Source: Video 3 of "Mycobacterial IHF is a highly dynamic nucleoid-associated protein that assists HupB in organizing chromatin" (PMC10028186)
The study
The authors examine two nucleoid-associated (DNA-binding) proteins, HupB and the mycobacterial integration host factor (msIHF), in Mycobacterium smegmatis, and ask what each does in chromosome organization.

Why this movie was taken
It follows the hupB deletion strain (ΔhupB/msIHF-EGFP), in which msIHF is replaced by an msIHF-EGFP fusion, used here to visualise the nucleoid (the chromosome region of the cell). Live cells grow in liquid medium in a microfluidic chamber; no drug treatment is indicated. Green is msIHF-EGFP; the dark blue layer is probably the transmitted-light image, although this is not stated. Single panel, wide-field fluorescence, one frame every 10 min, printed clock 0 to 1200 min, 121 frames. Scale bar 2 µm. The matching strain with HupB is in a separate movie.

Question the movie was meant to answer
In cells without HupB, how is the msIHF-EGFP signal distributed inside the cells, and how does it behave as the cells grow and divide?

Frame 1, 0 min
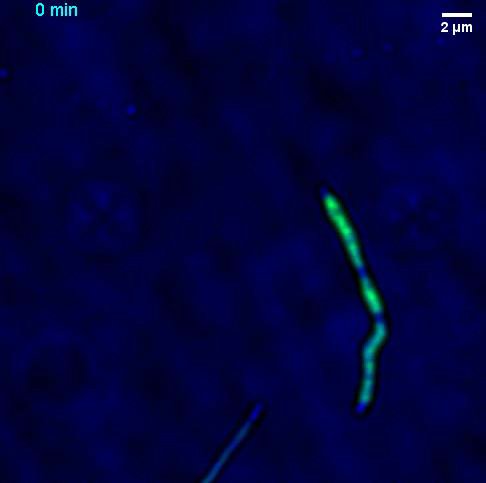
Mycobacterium smegmatis is a rod that adds wall at its poles, the old pole usually faster, and divides by building a septum between segregated chromosomes. Its DNA is folded by nucleoid-associated proteins. HupB, an HU homologue with a long basic C-terminal tail, and msIHF, which is essential in this species, both bind widely across the chromosome. Here HupB is absent and every msIHF molecule carries EGFP, so the signal reports where msIHF sits and, by inference, the nucleoid. The movie tests whether msIHF still follows a chromosome that replicates, segregates and divides without HupB.

At the start, msIHF-EGFP fills most of a roughly 15 µm chain but leaves the outer tips nearly empty, as expected for a DNA-bound protein rather than free EGFP. Two gaps split it into three stretches of about 6, 3 and 6 µm, so the chain holds at least three nucleoid territories. The gaps could be septa or DNA-free zones between segregated chromosomes; the outline alone cannot decide. The sharp bend beside the lower gap may reflect an earlier division with the daughters still attached. Within each stretch the signal is uneven, suggesting locally denser DNA or msIHF. A second cell, partly out of view, is much dimmer, so msIHF-EGFP level probably varies between cells.

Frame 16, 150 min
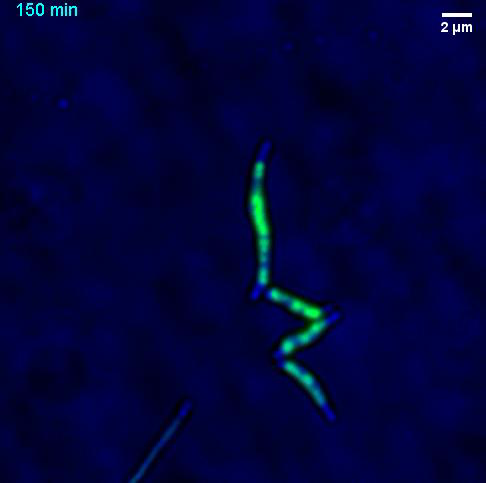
The chain is growing and resolving into separate cells, so msIHF-EGFP stays with nucleoids that still segregate without HupB. In the lower 6 µm stretch, a msIHF-poor gap is clear by 50 min, and the cell bends sharply there between 80 and 100 min. The signal therefore splits before the daughters hinge apart, as expected if chromosomes segregate before the septum gives way. In M. smegmatis, such V-shaped snapping comes from mechanical rupture of the outer wall at the septum. The two original gaps also hinge open, and free tips now project past them, so both now mark cell boundaries.

Total length rises from about 15 to 25 µm, doubling in roughly 200 min. Signal-poor tips lengthen to about 1 µm at several poles, probably because new polar wall extends ahead of the nucleoid. The uppermost cell reaches about 10 µm without visibly dividing; its signal breaks into a bright central mass and smaller outer clumps, perhaps uneven compaction or early segregation.

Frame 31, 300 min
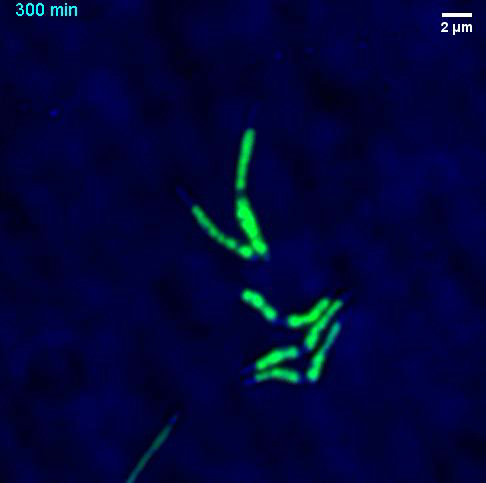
The cells have entered another round of chromosome segregation and division without HupB, and msIHF-EGFP again partitions into the daughters. The long upper cell snaps between 180 and 200 min, giving daughters of about 7 and 4.5 µm. It breaks at the lower edge of its bright central mass, so the earlier clumping was probably separating nucleoids. The daughters swing into a V by 300 min, still touching at the new poles.

In the three lower cells, msIHF-poor gaps become obvious between 220 and 250 min, and the upper and lowest of these cells bend sharply at them. Their near-synchrony fits recent common ancestry. The long upper daughter gains a similar gap by 300 min, while its shorter sister does not, perhaps because it started smaller.

Total length reaches about 42 µm, still doubling in about 200 min, and polar tips stay signal-poor. The stretches look brighter and smoother, but the dim neighbour brightens too, so focus or display change may contribute.

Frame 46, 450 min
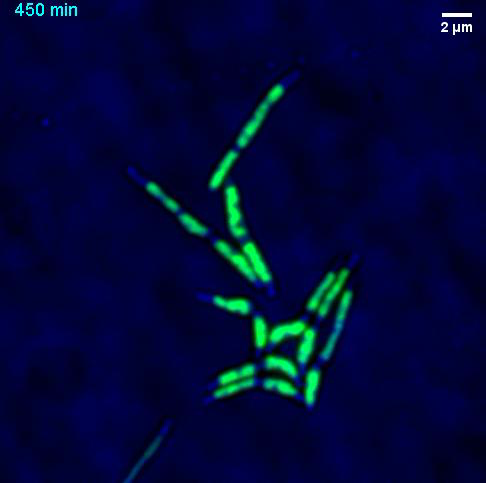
The cells pass through another round of chromosome segregation without HupB, so the separate msIHF-EGFP stretches roughly double, from about 9 to 19. Timing is looser than in the last round: the outermost lower cell splits its signal by 320 to 350 min, the shorter sister of the upper V by about 350 min, and most others by 380 to 420 min. The shorter sister thus lagged rather than failed. Segregation again precedes separation: the upper cell's gap, visible at 300 min, opens only by 450 min, with the ends slipping past each other, and the middle cell bends at its gap after 420 min.

Several splits are unequal. The outermost cell forms a dim stretch near 5 µm beside a bright one near 2.3 µm, perhaps through asymmetric polar growth and less compact DNA. Total length reaches about 75 µm, doubling in roughly 180 min. Outer tips reach about 1.4 µm, though sharper focus at 450 min makes them easier to see.

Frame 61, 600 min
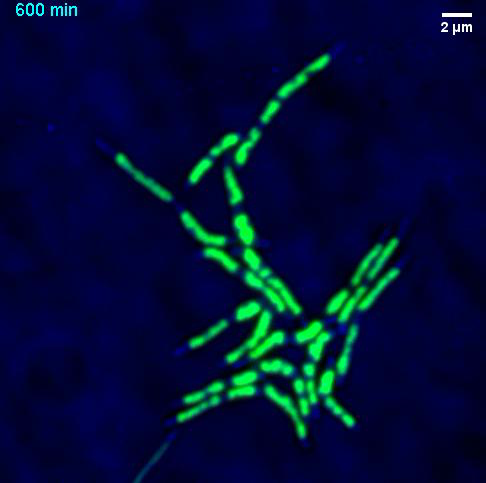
Another round of chromosome segregation passes through the lineage without HupB: separate msIHF-EGFP stretches again roughly double, from about 19 to about 40. Total cell length reaches about 120 µm, so doubling is still near 200 min and shows no clear slowing.

The unequal pair noted earlier is informative. The long, dim stretch first thins near its inner end from about 490 to 530 min, but that gap fills again; the lasting gap forms near its middle by about 560 min, leaving two brighter stretches near 3 µm. Its short, bright sister also divides, and its daughters snap into a V between 590 and 600 min. The length and dimness therefore did not block segregation; DNA spread before partition is a likelier reading than a lasting compaction defect, and a thin place in the signal is not always a division site.

Older gaps now become breaks: the upper cell folds at its gap between 520 and 550 min, and the left cell's ends slide past each other by 580 min. Segregation still comes before mechanical separation. Many outer poles remain msIHF-poor. The partly visible neighbour stays dim with no obvious split, so its low msIHF-EGFP level persists.

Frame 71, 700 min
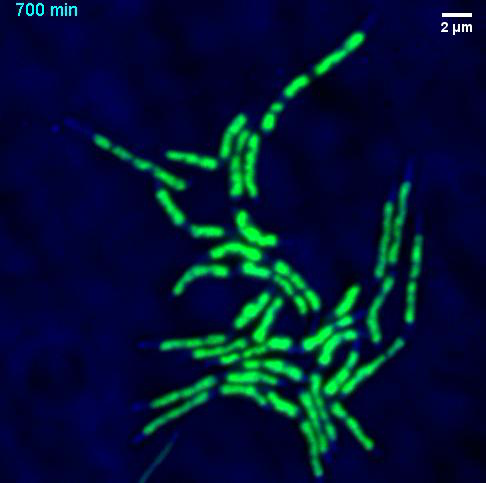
The lineage is mostly growing and separating mechanically now. msIHF-EGFP stretches rise only modestly, from about 40 to just over 50, while the signal area grows by half, and many stretches lengthen; the outer right-hand ones go from about 3 to 5 µm. This probably falls between segregation rounds, with nucleoids extending along growing cells, though segregation is not synchronous. In most cells, msIHF-EGFP still spreads along that length without HupB.

One short cell in the right-centre departs from this. Its msIHF-EGFP stays a single, broad stretch near 2 µm, while faint, diffuse signal fills its inner end from about 670 min. The cell reaches about 3.3 µm by 700 min, so its nucleoid is not extending with it.

Gaps left by earlier segregation become breaks. The arc beside the upper chain snaps into a V by 620 min, and two cells lying end to end below it slide side by side by 650 to 670 min. Growth against attached neighbours probably drives this sliding.

The outermost left cell reaches about 7 µm, and its signal breaks into roughly four unequal clumps by 700 min, suggesting renewed segregation or uneven DNA compaction. Its msIHF-poor outer tip reaches about 2 µm, while a gap opens in its sister.

The dim neighbour's visible end barely advances, so that pole may not be growing.

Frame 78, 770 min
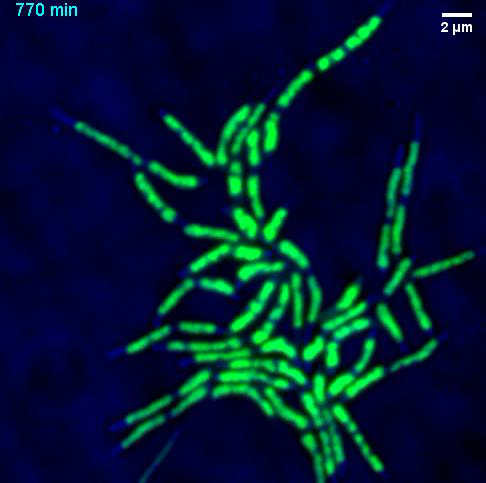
The lineage has entered a new wave of chromosome segregation while septa from the previous round rupture, raising separate msIHF-EGFP stretches from just over 50 to roughly 75. The two parallel right-hand cells each gain a clear msIHF-poor gap by about 740 to 750 min, as do the lower-left pair, so partition without HupB again precedes visible separation.

The short right-centre cell misses this wave. It lengthens from about 3.3 to 4.1 µm, yet its msIHF-EGFP stays one broad stretch that shortens slightly to about 1.9 µm, and both ends now hold faint diffuse signal rather than the dark of ordinary tips. Growth continues there while nucleoid extension has stopped, and some msIHF-EGFP is probably off the DNA.

Breakage is abrupt. The outermost right cell snaps between 720 and 730 min, and its upper daughter then swings nearly crosswise by 770 min. In the centre, a bright daughter flips from crosswise to steeply angled between 760 and 770 min, as expected if stored wall tension is released when the outer wall fails.

Only one of the four clumps' gaps in the outermost left cell became a division site. Its outer daughter carries a nearly continuous stretch of about 5 µm, so the other clumps were probably transient uneven DNA or msIHF distribution, not four segregated chromosomes. The dim neighbour's visible pole still barely advances.

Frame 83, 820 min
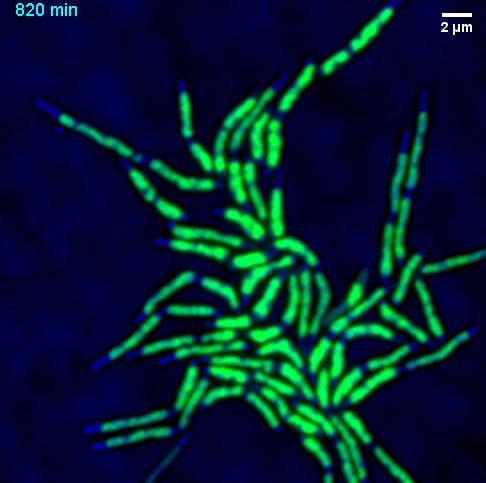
The lineage is mostly turning partitions made in the last segregation wave into physical separation. In the two lower-left cells, msIHF-poor gaps seen by about 750 min become sharp bends by 800 min, and the inner and outer daughters swing apart. Yet the parallel right-hand cells, with gaps of similar age, remain aligned, so septal rupture is timed separately from chromosome partition, or neighbour contact masks it.

The right-centre cell with the undivided nucleoid diverges further. It reaches nearly 5 µm, but its bright msIHF-EGFP stretch contracts to about 1.5 µm and its ends grow steadily brighter, so the protein is moving from a shrinking nucleoid into the rest of the cell.

Some movements are abrupt: in the centre-left, one cell flips alongside its neighbour between 770 and 780 min. Two adjacent central cells split their signal and then shed daughters that rotate nearly crosswise by 820 min. A single upper-left cell goes from faint gap to bend within about 30 min.

In the uppermost cell, about six clumps smooth into two stretches while the main gap persists. This again suggests that most clumping without HupB is transient uneven packing, although focus may contribute. The outermost left pole stays msIHF-poor over about 2 µm.

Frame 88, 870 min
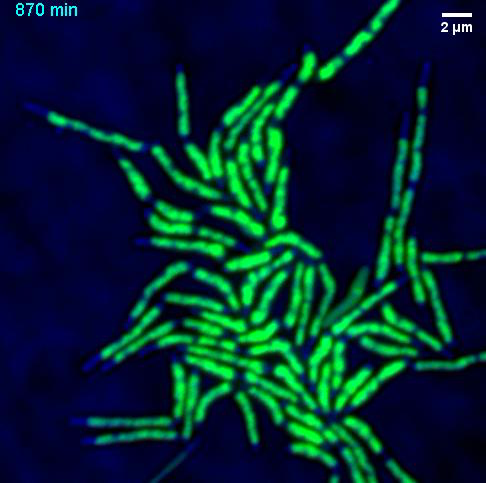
The right-centre cell that never divided its nucleoid now loses it altogether: msIHF-EGFP spreads from the nucleoid through the whole cell. At 820 min a bright stretch of about 1.5 µm sits between ends already filled with diffuse signal; it shrinks to a focus under 1 µm by about 850 min, and by 870 to 890 min the cell is almost evenly dim close to its tips. The signal summed along the cell changes little, by roughly a tenth, so most msIHF-EGFP is redistributed rather than lost and the envelope probably still retains it. msIHF has probably come off condensing, dying or degraded DNA. Bleaching is unlikely because adjacent cells stay bright. The cell lengthens only to about 5.3 µm and then stops. This single failure cannot be attributed to missing HupB without the matching strain.

Elsewhere the lineage proliferates normally. The cell just below the uppermost chain splits its signal by about 840 min, then offsets at the gap. A left-hand cell folds at its gap around 840 to 850 min, and a lower-right daughter rotates away from its outer sister. The parallel right-hand cells extend their outer pole by nearly 2 µm yet still lie aligned, and one gains a further gap near its tip, so segregation can start again before sisters visibly separate.

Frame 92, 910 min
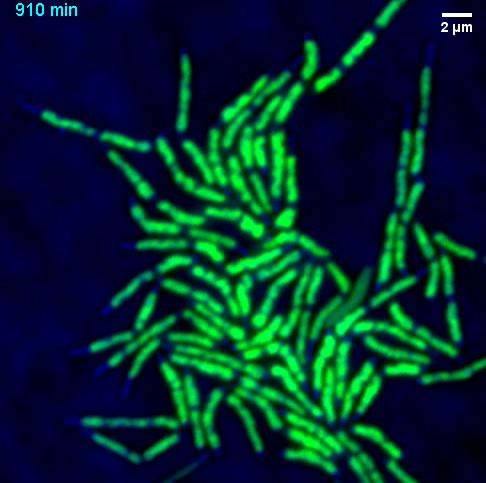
The lineage passes through a burst of septal rupture, turning recent msIHF-EGFP partitions into separate cells. In the lower-left parallel pair, one sister forms a clear gap by about 890 min and folds there by 900 min, while the other stays straight, so even close relatives rupture septa independently. The outermost left cell's uneven clumps resolve into two main stretches by 900 to 910 min, again suggesting that clumpiness gives way to ordinary segregation without HupB.

On the right, the bright rod beside the failed cell gains a gap by 880 min and its halves then offset; a cell below it breaks by 890 to 900 min. One of the long parallel right-hand cells finally kinks at its old gap by 910 min, supporting delayed rupture rather than failed division.

The failed cell stays evenly dim and no longer elongates, holding near 5 µm while neighbours grow around it, consistent with death. Its total msIHF-EGFP is nearly unchanged from before the nucleoid disappeared, so there is no sign of a large leak; the protein is spread out inside the cell, no longer gathered on DNA.

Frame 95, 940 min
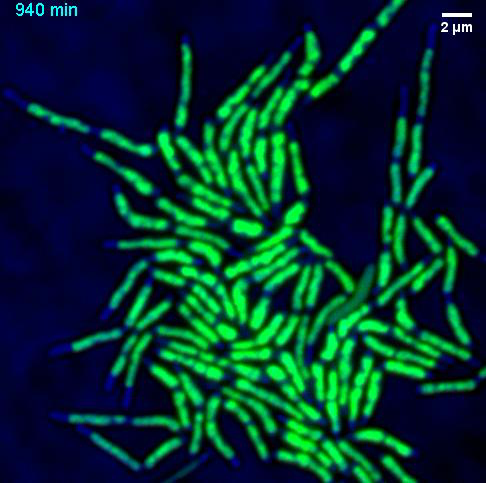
The lineage is both partitioning new chromosomes and opening older septa, and outside the one failed cell neither step stalls visibly without HupB. The parallel right-hand chains show both. Their inner members split msIHF-EGFP into further stretches, while one old junction opens and the lower daughter's freed end swings outward by 940 min. These chains did separate, only later, so rupture was delayed rather than failed. Nearby, a lower daughter pivots from nearly in line into a sharp V, as expected when one remaining wall connection acts as a hinge.

On the lower left, the sister that stayed straight now has a clear msIHF-poor gap yet remains aligned, so segregation again precedes bending. In the centre, two end-to-end cells slide alongside each other by 930 min, then the lower one divides its signal by 940 min. Sharper focus after 910 min exaggerates some gaps, but not these movements.

The failed cell remains evenly dim and does not recover or visibly elongate.

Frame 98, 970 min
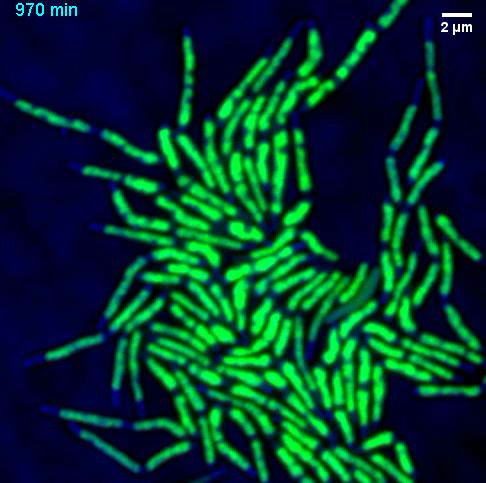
The lineage keeps turning partitioned nucleoids into separate cells, and septal rupture also rearranges the crowded interior. Beside the failed cell, one daughter swings from crossing toward it to lying parallel with it within one 10 min step, and adjacent cells tilt into the same alignment. That speed fits release of stored wall tension rather than growth, with crowded neighbours probably steering where the daughter settles. At the lower right, a curved cell opens into a sharp V by 960 to 970 min, and both parallel right-hand chains bend at further gaps.

On the lower left, the sister that stayed aligned now kinks at its gap, so its rupture followed segregation by a few tens of minutes. New partition continues without HupB: a cell in the lower fan sharpens a msIHF-EGFP gap by 960 min.

The failed cell remains dim and does not lengthen. The dim neighbour's visible end shifts outward as the colony expands, so it is probably being pushed rather than growing.

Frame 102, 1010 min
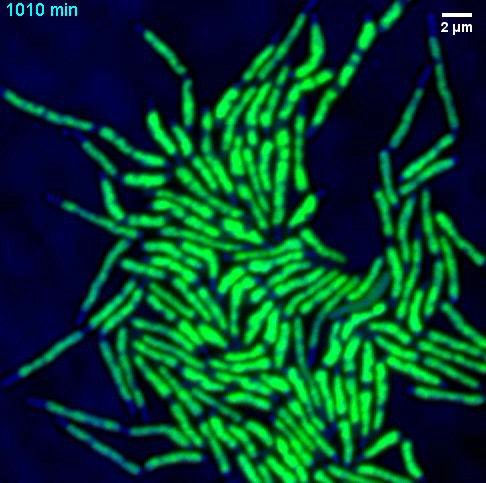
The lineage keeps partitioning chromosomes and rupturing older septa without HupB. The solitary upper-left cell shows the order best: it stays nearly straight through 990 min despite its msIHF-poor gaps, bends slightly by 1000 min, then its outer daughter swings aside by 1010 min. This fits an initial tear in the outer wall followed by rapid hinging on what remains. A left-hand cell snaps earlier, by 980 min, and a curved cell just below it separates into two stretches meeting at a sharp angle.

In the uppermost chain, a long clumpy stretch resolves into two by 1000 to 1010 min, so some clumpiness there preceded real segregation. On the right, two daughters that had formed a V come to lie nearly parallel, more gradually than the snaps, probably through growth and neighbour contact.

The failed cell remains dim without recovering. The dim neighbour's end leaves view at the lower edge, consistent with the expanding colony pushing it away.

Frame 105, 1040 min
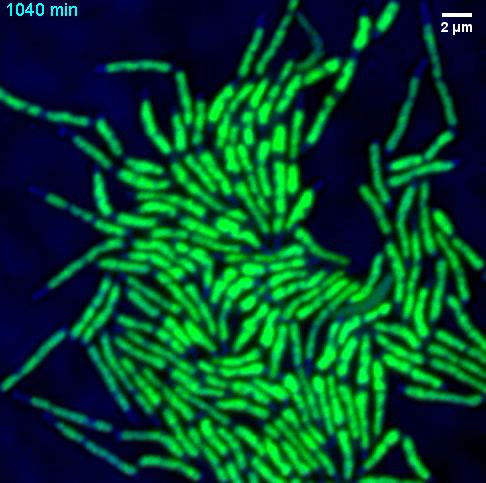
A second cell in this lineage fails, this time at the edge of the uppermost chain. It was already bent near its middle and wide, with one nearly continuous bright msIHF-EGFP stretch at 1010 min. By 1020 min most of that signal has gone, leaving a thin, dim cell with a small bright focus near its inner end that fades by 1030 min. Signal summed over the cell falls by roughly two thirds within one 10 min step, and the signal's width drops by about a third, while length stays near 4.5 to 5 µm. Losing signal and width together suggests lysis: turgor collapses and msIHF-EGFP escapes. The first failed cell kept most of its signal and spread it inside over tens of minutes, so the two probably died differently. Two losses among well over a hundred cells are too few to blame on missing HupB.

Neighbours keep dividing. A left-hand cell bends at its gap by 1020 min, and its inner daughter folds alongside a neighbour by 1030 min; one of the paired right-hand cells kinks at its gap by 1040 min. The solitary upper-left cell's outer daughter swings more steadily, to nearly a right angle, suggesting that growth and pushing continue turning a hinge after its first rupture.

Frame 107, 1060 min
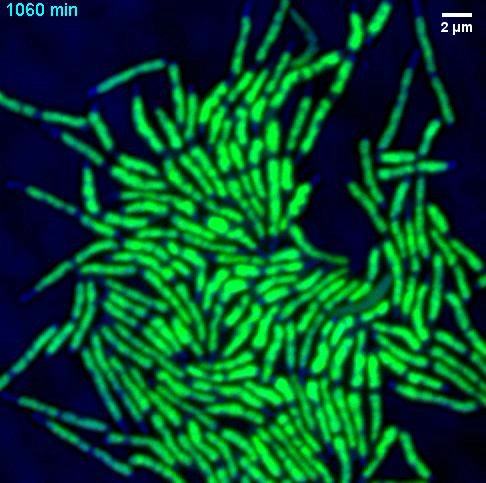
The lineage still segregates its chromosomes first and separates its cells later, without HupB. On the left edge, a cell whose msIHF-EGFP was nearly continuous at 1040 min has two stretches and a slight bend by 1060 min. On the right, the lower of two close-lying cells gains a mid-cell gap but stays straight. In the lower-left parallel pair, by contrast, one sister kinks at its gap by 1050 min and its outer daughter then sits offset, while the other only curves.

The solitary upper-left cell's outer daughter swings past a right angle and lengthens from about 4.6 to 5.3 µm. Its steady turn near no crowded neighbours suggests that growth at the hinge, or the liquid flow, contributes more than pushing.

In the centre, a cell that was already unusually wide and bright resolves from a two-lobed shape into a short, very bright oval beside a smaller stretch. It may have split unequally, or be tilted out of plane; the display is saturated there, so its brightness need not mean more msIHF.

Both failed cells stay dim; the thin one retains residual signal, so its loss was incomplete.

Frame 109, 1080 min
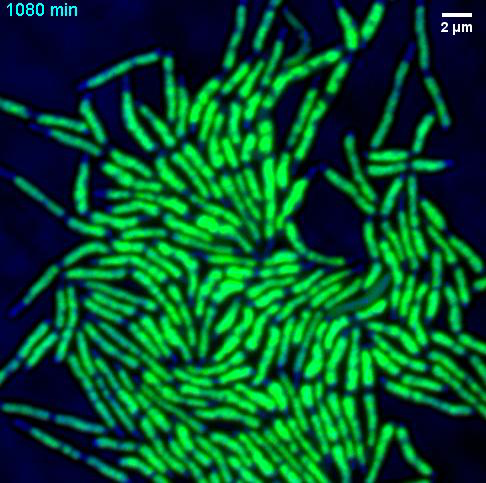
The colony is both dividing and pushing on itself, with no sign that chromosome partition stalls without HupB. At the right edge, a cell still in line with its sister at 1070 min has its lower daughter turned sharply outward by 1080 min, another abrupt rupture at an older msIHF-poor gap. On the lower left, a long peripheral cell gains a clear gap while staying straight, so segregation again leads separation.

Growth pressure is easiest to see around the cell-free space. A short rod beside the failed cell slides roughly 1.5 µm toward that space, mostly by 1070 min, and the cell ahead pivots until its pole nearly touches the opposite bank. That outpaces one cell's elongation, so accumulated pushing was probably released. Left-hand cells also move outward about 1 µm.

The bright central oval now looks longer, favouring a tilted cell over a compacted nucleoid, though overlap could contribute. Lower-left signals look more beaded, perhaps from focus. Both failed cells remain dim.

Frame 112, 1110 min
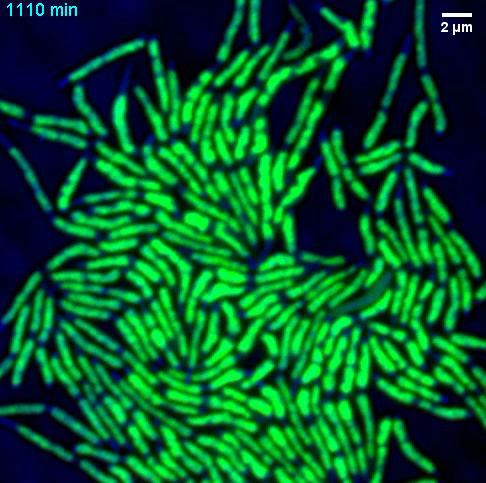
The lineage ruptures several older septa while its growth pushes daughters outward, and chromosomes still stay partitioned without HupB. The curved cell lining the cell-free space holds its arc to 1090 min, then breaks at its msIHF-poor gap into a near right angle by 1100 min. On the opposite bank, one arm of a V frees its inner end in the same step and swings parallel to the other. At the left edge, a chain bends further at its gap, and one of the lower-left parallel pair kinks by 1110 min.

An upper-left cell behaves differently: its msIHF-free outer tip lengthens from about 1.5 to 2.4 µm, as a thin extension narrower than the body, while its single msIHF-EGFP stretch stays near 4 µm and does not follow. The nucleoid has not clearly withdrawn; the pole has probably grown out ahead of it. Why the tip is so thin is unclear, and early damage remains possible.

The bright central oval looks short and wide again, so its apparent lengthening was probably overlap; it may still be tilted. Both failed cells stay dim.

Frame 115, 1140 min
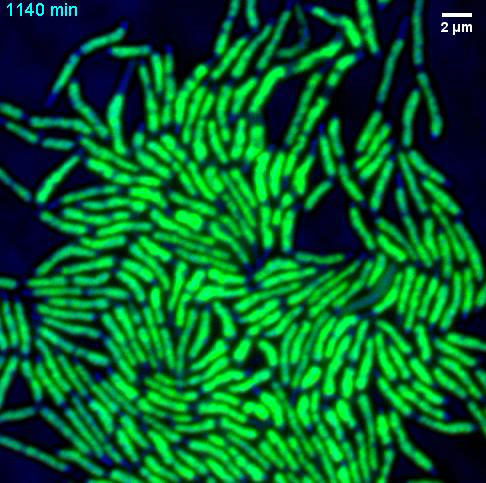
The lineage turns older chromosome partitions into separate cells while crowding forces whole groups outward, still with most cells partitioning normally in the absence of HupB. The solitary upper-left pair shows two successive ruptures. Between 1120 and 1130 min, one arm breaks near its middle and its short outer daughter swings nearly crosswise; by 1140 min the other, longer arm folds at its own msIHF-poor gap. Beside the cell-free space, another rod snaps by 1130 min and its lower daughter swings across the edge of the opening.

At the left margin, a fan of cells rotates together into an upright, parallel row as its shared pole region moves about 1.5 µm outward. That fits accumulated growth pressure rather than separate divisions. Behind it, two straight cells gain clear gaps by 1130 min, so segregation still leads bending.

The upper-left cell keeps its thin, msIHF-free tip at about 2.5 µm, and its single bright stretch still measures about 4 µm without dividing, so there is no loss of signal to suggest lysis. Both failed cells stay dim.

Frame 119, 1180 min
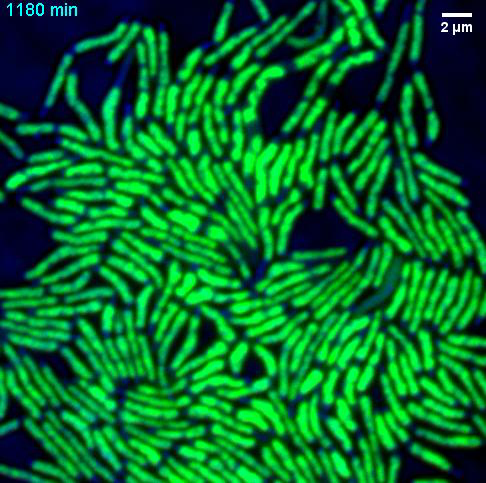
The colony's growth pressure is now moving whole files of cells while single septa keep rupturing between partitioned chromosomes. In the left-hand fan, a cell already carrying a msIHF-poor gap breaks between 1140 and 1150 min: its outer daughter joins the parallel stack, while its inner daughter turns steeply. The stack then slides outward about 2 µm, at a steady rate rather than in a jump, fitting summed elongation of the cells behind it. The upright row beyond it is pushed out of view.

At the upper left, the short outer daughter swings gradually from crosswise to nearly parallel with an advancing cell bundle, so pushing probably helps here, despite the earlier emphasis on growth at the hinge or liquid flow.

New partition continues without HupB: an uncrowded upper-right cell gains a clear msIHF-EGFP gap by 1180 min. The empty-tipped cell stays bright, and both failed cells remain dim.

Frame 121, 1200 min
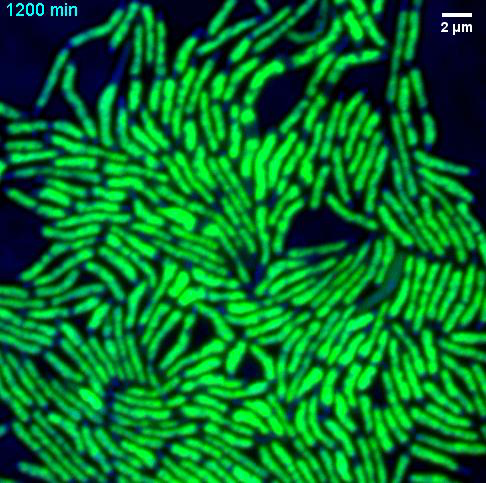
The colony ends the movie still growing and dividing without HupB, its outward pressure now realigning cells as well as moving them. A left-margin cell shows partition becoming clearer: its faint msIHF-poor gap sharpens by 1190 min and its halves bend slightly there by 1200 min. At the upper right, the recently partitioned cell turns upright beside its neighbour, mostly by 1190 min, with its gap intact. The fan below it advances outward about 1 µm in steady steps, as expected from summed elongation.

One curved cell near the upper opening gathers msIHF-EGFP at its inner end into a rounded focus, now nearly cut off from the rest of its stretch, beside a dim region. This could be an unequal split, nucleoid compaction or early damage, but tilt could also explain it. Both failed cells stay dim, and the empty-tipped cell stays bright with its stretch undivided.

Across 20 h, msIHF-EGFP thus remains largely confined to nucleoids, is passed to daughters and usually separates before cells bend. HupB is therefore not essential for this behaviour in most cells. One cell that kept a single nucleoid and then lost it shows that failures occur; whether they, or subtler defects, reflect missing HupB requires the matching strain.

